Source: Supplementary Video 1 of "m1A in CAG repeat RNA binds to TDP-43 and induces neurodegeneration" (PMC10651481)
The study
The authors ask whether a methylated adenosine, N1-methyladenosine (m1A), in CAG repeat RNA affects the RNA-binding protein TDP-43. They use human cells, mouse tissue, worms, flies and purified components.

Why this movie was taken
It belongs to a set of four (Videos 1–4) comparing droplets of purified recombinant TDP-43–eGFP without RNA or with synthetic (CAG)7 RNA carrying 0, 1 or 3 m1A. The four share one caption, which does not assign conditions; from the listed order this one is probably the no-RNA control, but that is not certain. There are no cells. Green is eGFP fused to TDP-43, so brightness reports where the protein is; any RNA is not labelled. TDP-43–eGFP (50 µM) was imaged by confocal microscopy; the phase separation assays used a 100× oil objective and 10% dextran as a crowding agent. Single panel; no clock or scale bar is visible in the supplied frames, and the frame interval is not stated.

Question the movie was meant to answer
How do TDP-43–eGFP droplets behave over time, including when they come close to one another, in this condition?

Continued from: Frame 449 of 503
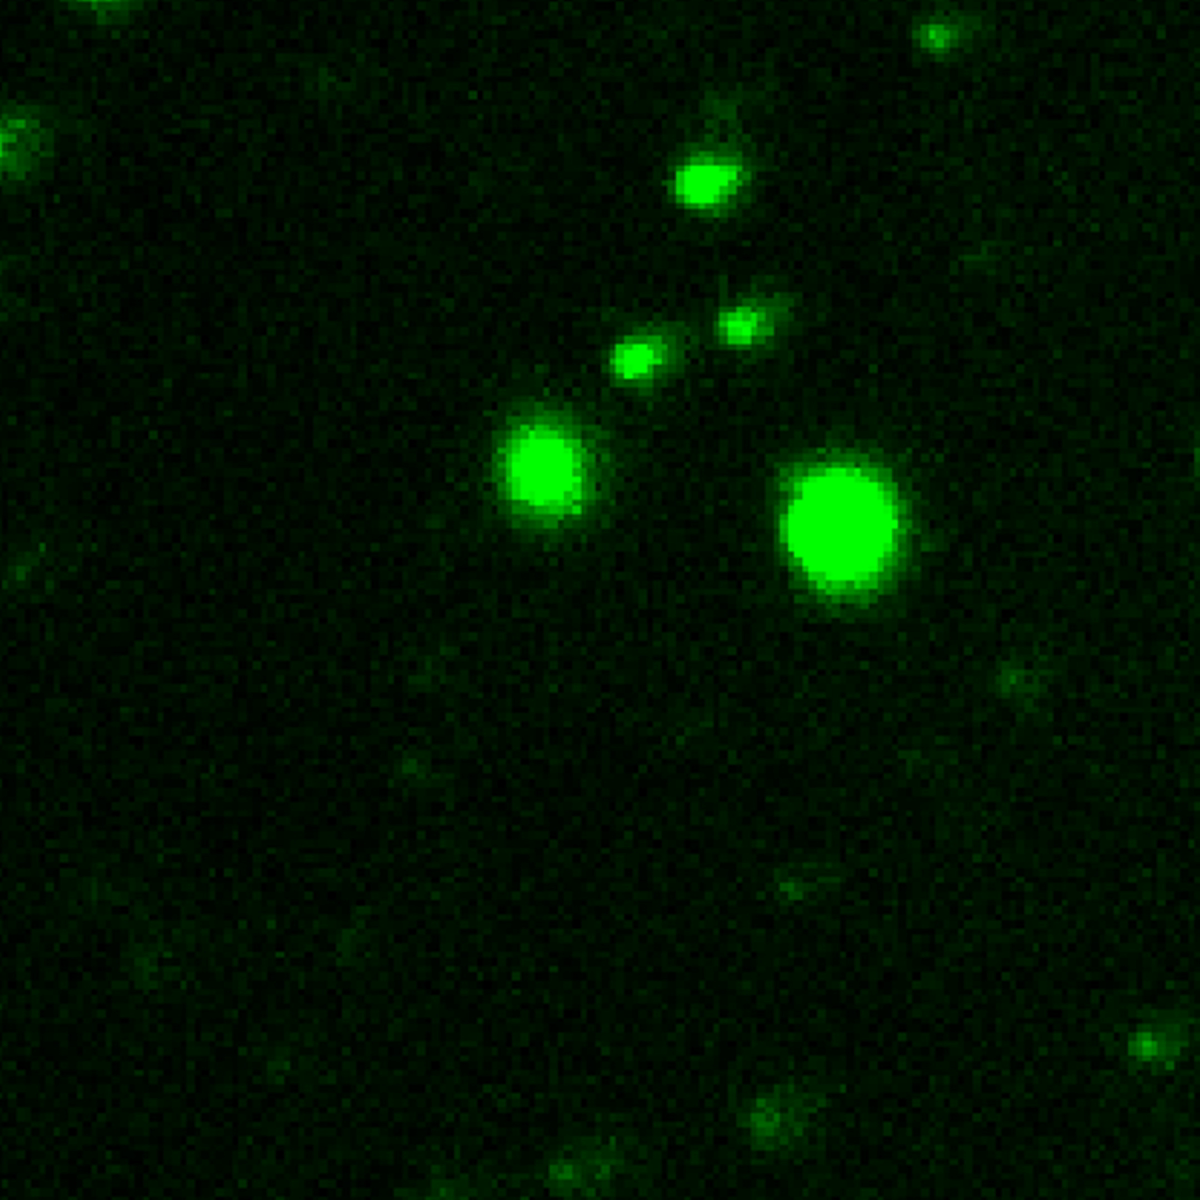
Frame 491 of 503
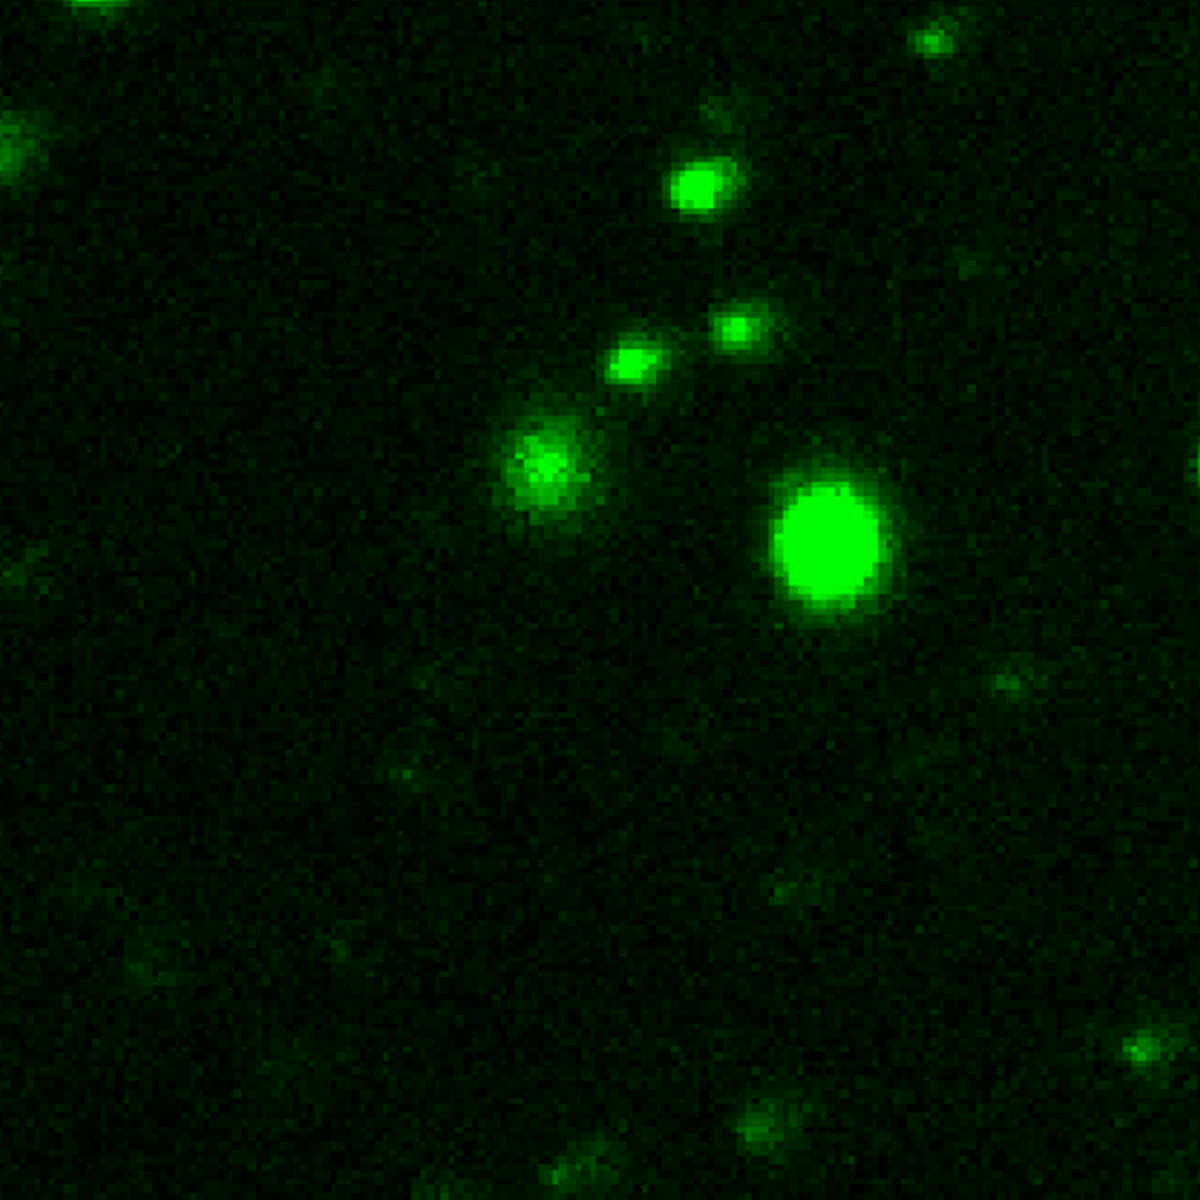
The smaller suspended TDP-43–eGFP droplet drifts out of the focal plane again and partly returns. It loses its bright core, is faintest about two-thirds of the way through, and then regains a speckled centre while keeping a broad halo. The merged and anchored droplets stay bright, so vertical thermal motion again explains the fading better than dissolution, bleaching or a whole-field focus shift. After shared drift, it ends only slightly nearer the close pair. A dark gap remains, and no second fusion occurs.

The merged droplet moves slightly away from the pair but keeps its size and near-round shape. It neither splits nor visibly gains protein while its neighbour fades, so ripening remains unsupported.

With the movie almost over, the one observed coalescence and relaxation still supports a liquid-like dense phase. It is a single event, however, and without the frame interval or scale it gives no viscosity. Whether m1A RNA changes this behaviour can be judged only against the companion movies.

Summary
Purified TDP-43–eGFP is already demixed at frame 1 into dense droplets in a dim dilute phase. From other work, weak multivalent contacts, especially through its prion-like tail, hold such a phase together, and dextran crowding promotes it. Small, compact droplets keep their spacing and are probably stuck to the coverslip. Two larger ones remain suspended, wander sideways and fade in and out, which fits movement through the focal plane. Up to frame 183 the larger one swings toward an anchored neighbour several times (closest near frames 57, 99 and 155), each time nearer, but probably without touching it. By frame 211 their signals overlap. Between frames 211 and 281 they meet, a waist forms and fills, and one elongated body remains. By frame 351 surface tension has probably pulled it nearly round, and it stays so through frame 491. The smaller suspended droplet never fuses, and its fading and recovery argue against dissolution. No ripening is evident.

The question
The movie answers the question partly. TDP-43–eGFP droplets can behave as a liquid here: frames 211–281 show contact, loss of the waist (between frames 239 and 267) and coalescence, and frames 281–351 show rounding. Proximity alone is not enough, because the near misses up to frame 183, the anchored pair and the second suspended droplet give no fusion. Without established contact, these do not show resistance to merging. Each image is held for 14 frames, so the movie holds only 36 distinct time points and the waist fills within one or two of them. One event gives no fusion frequency, and without the true exposure interval or scale it gives no viscosity or surface tension. Companion movies of the set show both outcomes: in Videos 2 and 3 overlapping droplets become one round body, while in Video 4 two large droplets overlap for about ten exposures and then separate. Overlap alone is therefore not fusion, but the lasting single body here is. Their conditions are not assigned, so they cannot yet be read as an effect of m1A. If this is the no-RNA control, RNA is not required for fluidity. Full-length TDP-43 nearly free of nucleic acid has formed liquid droplets before, which stopped flowing within two hours (PMC5830921), although a recent review holds that stable liquid droplets need RNA or chaperones (PMC12930980).

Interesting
First, after fusion the merged droplet stays in focus, whereas its larger parent had repeatedly blurred. Its mean-square sideways step is also about a third of that parent's and a quarter of the smaller suspended droplet's, although it is only about a tenth wider than the parent and a third wider than the smaller droplet, so size alone does not explain the slowing. It may be resting on, or loosely tethered to, the coverslip through its formerly anchored partner. I am moderately confident; larger size also hides defocus. Z-stacks on passivated and untreated glass would test this.

Second, the smaller suspended droplet comes much nearer the close anchored pair over the movie, its distance falling by about three-fifths (frames 1, 113, 211, 351 and 491), despite local reversals. The larger one likewise closes on its anchored neighbour in successive swings before fusing. Weak flow could cause this, as could chance or, less likely, attraction. Confidence in the net approach is high, but in any cause low. Inert tracer beads and many droplet tracks would separate these.

Third, the anchored droplets that remain unfused persist beside much larger ones, and three of the brightest keep their total signal within a few percent, including one whose brightness is hardly clipped. Slow protein exchange or surface pinning might suppress ripening, or the movie may simply be short. Confidence that they do not shrink is fairly high, but in the reason low. Longer, unsaturated imaging with FRAP of whole droplets would test exchange.

